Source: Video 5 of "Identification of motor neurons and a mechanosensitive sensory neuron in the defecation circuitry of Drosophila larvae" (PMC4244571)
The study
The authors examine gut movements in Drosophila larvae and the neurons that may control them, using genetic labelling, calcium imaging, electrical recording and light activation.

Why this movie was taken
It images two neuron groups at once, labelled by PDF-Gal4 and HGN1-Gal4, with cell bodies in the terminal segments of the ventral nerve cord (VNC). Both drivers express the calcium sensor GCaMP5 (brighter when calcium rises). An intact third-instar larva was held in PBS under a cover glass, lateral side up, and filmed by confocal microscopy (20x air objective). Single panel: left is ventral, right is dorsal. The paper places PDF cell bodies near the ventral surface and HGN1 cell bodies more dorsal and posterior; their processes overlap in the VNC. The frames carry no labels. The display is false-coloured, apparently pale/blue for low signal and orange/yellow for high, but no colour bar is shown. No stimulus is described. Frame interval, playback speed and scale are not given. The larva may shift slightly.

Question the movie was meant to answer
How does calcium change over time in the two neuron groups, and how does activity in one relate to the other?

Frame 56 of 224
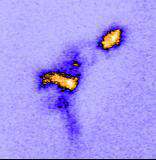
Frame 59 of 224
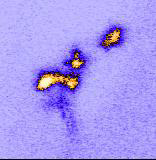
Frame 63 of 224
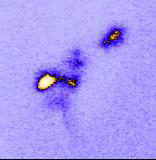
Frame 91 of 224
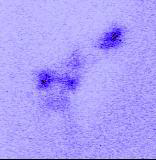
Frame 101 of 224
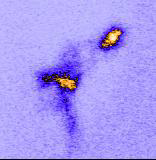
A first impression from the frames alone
A large HGN1 calcium rise fails to recruit the PDF somata. Frames: HGN1 brightens again around frames 71-77 while the PDF somata keep declining and the focus assigned to PDF neurites never lights. The neuropil rises less than in paired episodes. Notes: HGN1 soma brightness matches later successful episodes. Inference: HGN1 activity alone is not sufficient. A PDF refractory period, missing co-input or inhibition could gate transmission, perhaps so that hindgut commands are not repeated too soon. It happened once.

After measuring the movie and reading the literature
A weak leader burst leaves its partner silent
In one fly larva, five of six large bursts in one group of gut-controlling nerve cells were followed by a second group and one was not; the one that failed was weaker in the nerve fibres, and the first reader had probably swapped the names of the two groups.

Two groups of motor neurons drive the larval hindgut and anal sphincter. In this movie, of one larva, the upper-right soma, central neuropil and a descending process brighten first, then a small mid focus and the left soma switch on. Six large bursts start this way; five complete and one does not. The failure, at frames 71-77, is real: the upper-right soma reaches a level typical of successes, the mid focus stays at baseline, and the left soma continues an ordinary decay apart from a one-frame bump. Drift, saturation and repeated frames do not explain it.

The cause is untested: nothing was stimulated, and there is one large failure. Three things can still be said.

First, the names are probably reversed. The paper says PDF leads, its images in mirror put the leading cells where the upper-right soma lies, PDF somata stand off the neuropil in Video 4, and activating PDF contracts hindgut and sphincter while HGN1 drives mainly the sphincter. The paper's side labels and trace colours conflict, and HGN1 also has a descending process, so I put this near 80%. Read this way, a PDF burst failed to bring in HGN1.

Second, the failed burst was weaker in its fibres. Neuropil and process fell below the level before each of the five successes, and no other unlit frame reached that level (0 of 134). In the last cycle the process stayed below it for several frames, long after the previous burst, and the partner switched on only when it was passed. A weak burst meeting a threshold is therefore enough (about 60%). Against this, the separation is imperfect in the lower process, the baseline-corrected neuropil margin is small (2.67 against 2.97), and the cutoff was chosen after seeing the data.

Third, a refractory gate is neither needed nor excluded. The failure came at the shortest delay (17 frames against 34-54), so delay and strength cannot be separated. Against an absolute block, Figure 4H shows an unpaired leader rise about 34 s after the last follower peak, and HGN1 in isolated cord refires within about ten seconds. Shared upstream drive would look the same as direct transmission.

The paper plots an unpaired rise in Figure 4H and one-group events in Figure 5J but does not discuss them. Subthreshold bursts that fail to produce output are known in the breathing rhythm, and C. elegans defecation neurons fire all-or-none. What remains new is a modest description in one larva. Graded light activation of PDF at set delays, while recording HGN1, would decide.

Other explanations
1. Follower refractory period or post-burst inhibition (about 25%). For: the failure peaks 17 frames after an ignition, successes come at 34-54, so timing and amplitude are fully confounded in the single failure. Against an absolute block: Fig 4H's unpaired rise comes about 34 s after the previous follower peak (read off the plot); HGN1 in dissected VNC refires in about 7-10 s, though that is another preparation; in Video 3 two HGN1 events are 26 frames apart against about 55-125 elsewhere, though the larva moves around then. A raised threshold is not excluded.
2. Missing co-input (about 10%, overlaps the main reading). GRASP and arbor overlap suggest but do not prove a PDF-to-HGN1 connection; the movie cannot tell direct transmission from shared drive. N could be low because follower dendrites stayed silent; P, which follows R, being low speaks against that alone.
3. Response hidden by residual calcium, focus or saturation (about 5%). For: L still decaying; frame 72 bump. Against: F has no residual signal and stays dark; L is not saturated at frame 73; paired ignitions drive L up within 1-2 frames; no drift.
4. Display or repeated-frame artefact (under 1%).

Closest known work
PMC4244571 (opened; source) is nearest: same neurons, and Fig 4H plots one leader-only rise. Left as new: a description of the failure in Video 5 and its relation to fibre signal (5 successes, 1 failure).
PMC6964920 (opened, passages): mammalian preBotC burstlets, low-amplitude events below a threshold that fail to trigger a burst and motor output. Same logic; different animal, circuit and method.
PMC9120479 (opened, passages): C. elegans enteric motor neurons fire all-or-none spikes and DVB is argued to be threshold gated. Same behaviour class; no leader-only failure in the passages read.
PMC3784516 (opened, passages): C. elegans DVB calcium spikes absent or ectopic in mutants, only 6 of 26 ectopic ones with expulsion. Differs: genetic, neuron to muscle.
Other hits in five searches were seen as abstracts only; none described PDF/HGN1 failures.

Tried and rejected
Hidden left-soma response: only a one-frame bump. Soma brightness as predictor: nearly as good by AUC (0.990) but the failed event lies inside the successful range. Speed of rise as predictor: process slope is poor (AUC 0.94), neuropil slope overlaps (0.997). Process threshold in lower and far regions: not clean (AUC 0.997, 0.996). Matching Video 5 to Fig 4H by spacing: no match (inference). My earlier use of frames 53 and 135 as internal controls is withdrawn, because they come two unique frames before ignition and may only show delay. Checks were script errors. No conversion to seconds, because no frame interval is given.

